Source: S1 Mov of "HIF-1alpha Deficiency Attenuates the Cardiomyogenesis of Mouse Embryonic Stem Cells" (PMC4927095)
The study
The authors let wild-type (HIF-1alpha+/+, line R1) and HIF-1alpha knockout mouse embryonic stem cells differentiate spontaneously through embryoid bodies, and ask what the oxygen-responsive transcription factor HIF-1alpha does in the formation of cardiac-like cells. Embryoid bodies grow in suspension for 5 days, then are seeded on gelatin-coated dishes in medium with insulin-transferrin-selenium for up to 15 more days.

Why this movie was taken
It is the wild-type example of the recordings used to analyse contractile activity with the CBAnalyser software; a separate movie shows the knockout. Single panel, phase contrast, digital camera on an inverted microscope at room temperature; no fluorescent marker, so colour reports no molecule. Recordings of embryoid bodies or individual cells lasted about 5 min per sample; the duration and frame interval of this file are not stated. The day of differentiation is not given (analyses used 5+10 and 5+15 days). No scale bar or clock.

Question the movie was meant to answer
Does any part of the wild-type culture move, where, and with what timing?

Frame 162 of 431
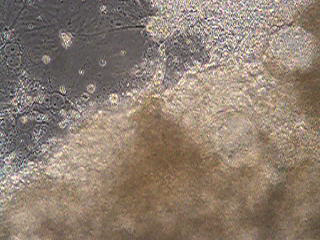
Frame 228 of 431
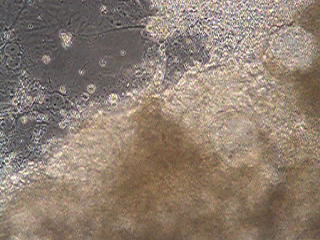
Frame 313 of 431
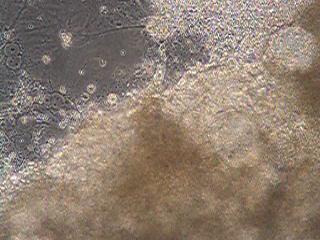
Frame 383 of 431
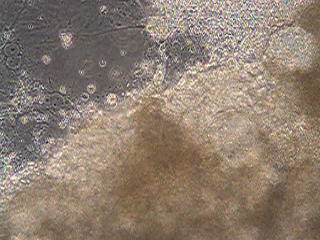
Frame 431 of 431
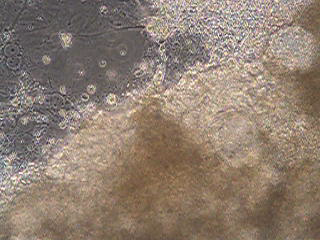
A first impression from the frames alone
Abrupt quickening of the beat together with a lasting change in activation order. Seen: onsets are about 17 frames apart until the beat at frame 311; the next interval is about 12 frames. From that first early beat, the flank bordering the outgrowth starts about half a frame after the substrate-facing flank, where before they differed by 0.1-0.2 frame, and the lag lasts to the end. Inference: a second, faster focus nearer the substrate-facing flank took control of the coupled tissue. This makes the body a network with at least two possible pacemakers rather than one fixed clock. Slower conduction between the flanks could explain the lag, but not by itself the early beat. Dropped frames would shorten intervals without changing the order, and each twitch still lasts the same number of frames.

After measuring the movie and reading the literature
Beating tissue switches who leads the beat
In one film, a clump of heart-like cells beat steadily with its two sides nearly in step; then one beat came about a third too early, and for that beat and the six that followed one side started about 30 milliseconds before the other, even when the rhythm had slowed almost back to normal.

First, what could not be tested: the film does not show where any beat starts, and only one such event exists, in one wild-type body. A pacemaker change is therefore an inference.

The observation itself holds. Two beating flanks meet at a notch. For 19 beats they keep a period of 16.77 frames and rise almost together. The next beat comes five frames early. Intervals then run 11.8, 13.7, 13.8, 15.3, 15.5, 15.5 and 16.3 frames: an abrupt quickening that fades. On the same early beat the right flank begins to trail the left. The lag is 0.44 frame on average, and all 7 later beats exceed all 19 earlier ones. Independent templates and a template-free measure give the same result. Onset and relaxation shift together while twitch width stays constant, and a simulated delay of this size is recovered. The camera is still and no frames repeat. At the 15 frames per second implied by the paper's printout, the change is about 29 ms.

Two results narrow the explanation. The lag is still 0.44 when the interval has returned to 16.3 frames, whereas three earlier beats at similar intervals show none. This speaks against rate alone, but it is one later beat, and the largest lags do fall at the shortest intervals. The change is also a step at the notch. The left flank is unchanged inside; the right changes slightly, by 0.03-0.06 frame.

My best reading, at about 55%, is that a site with faster access to the left flank fired early and took command. The main rivals are a lasting delay at the notch left by one early beat, and two coupled oscillators whose left member sped up. Against a clean spontaneous switch, the image dimmed slightly from f300 and the beat before was already 3-4% smaller. A suspected trigger cell at the margin changed only gradually.

The knockout film, the only other movie, has separate patches with their own rhythms and no switch. It is not a replicate, and nothing here bears on HIF-1alpha.

S2 Fig plots the first shortened intervals of the left flank without comment, and its period of 16.1 frames averages across the switch. I found no mention of the order change in the passages and figures opened. Relocation of the pacemaker is already described in human stem-cell monolayers and rodent cultures. This is one new case of a known kind.

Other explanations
1) An early beat from any cause that leaves a lasting delay at the notch, with the old pacemaker resuming: about 25%. For: the step sits at the notch, the left flank is unchanged inside and the rate drifts back. Against: needs a separate cause for the early beat and for five further shortened intervals, and a delay lasting seven beats. Not excluded. 2) Two oscillators coupled across the notch, the left speeding up and taking a phase lead: about 15%. For: 1:1 beating, left lead, largest lags at the two shortest intervals. Against: lag still 0.44 at interval 16.27. It overlaps with the main reading if the left flank itself is the focus. 3) Ordinary rate-dependent slow conduction alone: about 3%. Does not explain the early beat; fails at matched intervals (one later beat). 4) Dropped frames, changing frame rate, stage movement or changed twitch shape: about 2%. Widths constant, static regions still, onset and relaxation shift together, flanks disagree within the same frames. TRIGGER (separate question, cannot tell): a rounded cell at about (112,95) changes gradually both before and after the switch, with no distinctive step. The small dimming from f300 is unexplained.

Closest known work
Nearest opened: PMC8920264 (passages), 'pacemaker translocations' in human ES cell-derived cardiomyocyte monolayers on electrode arrays: the pacemaker region is stable for a run of beats, then relocates. Same: kind of event and cell type. Differs: human, flat, electrical, moves over 500 micrometres, many events. Left as new: one example in a mouse embryoid body seen by label-free video, with the rate transient and a step at one boundary. PMC9541716 (opened): murine ventricular cultures whose origin switches abruptly and often. There larger origin changes go with longer intervals; here the switch came with a short one, which disagrees with that trend. PMC4452796 (opened): rat monolayers with 1-3 initiation sites in 30 s of calcium mapping. PMC5339708 (opened): human ES monolayers, source stable for 20 min but changing over days. PMC8178324 (abstract only): clusters do not simply follow the fastest cell. Older mouse ES electrode studies were not retrieved, so absence in print is not claimed.

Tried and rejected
Dropped or repeated frames (none; a check: widths constant). Stage or focus jump (none before f424). Twitch-shape or template artefact (three thresholds, two independent templates and a template-free measure agree). Sampling bias (injected delays recovered). Lag explained by rate alone (fails at matched intervals, on one later beat). Locating the new focus (not possible). Same switch in the knockout movie (not seen). A visible trigger at about (112,95) (change is gradual). Literature on a lasting delay after an early beat (no close match).

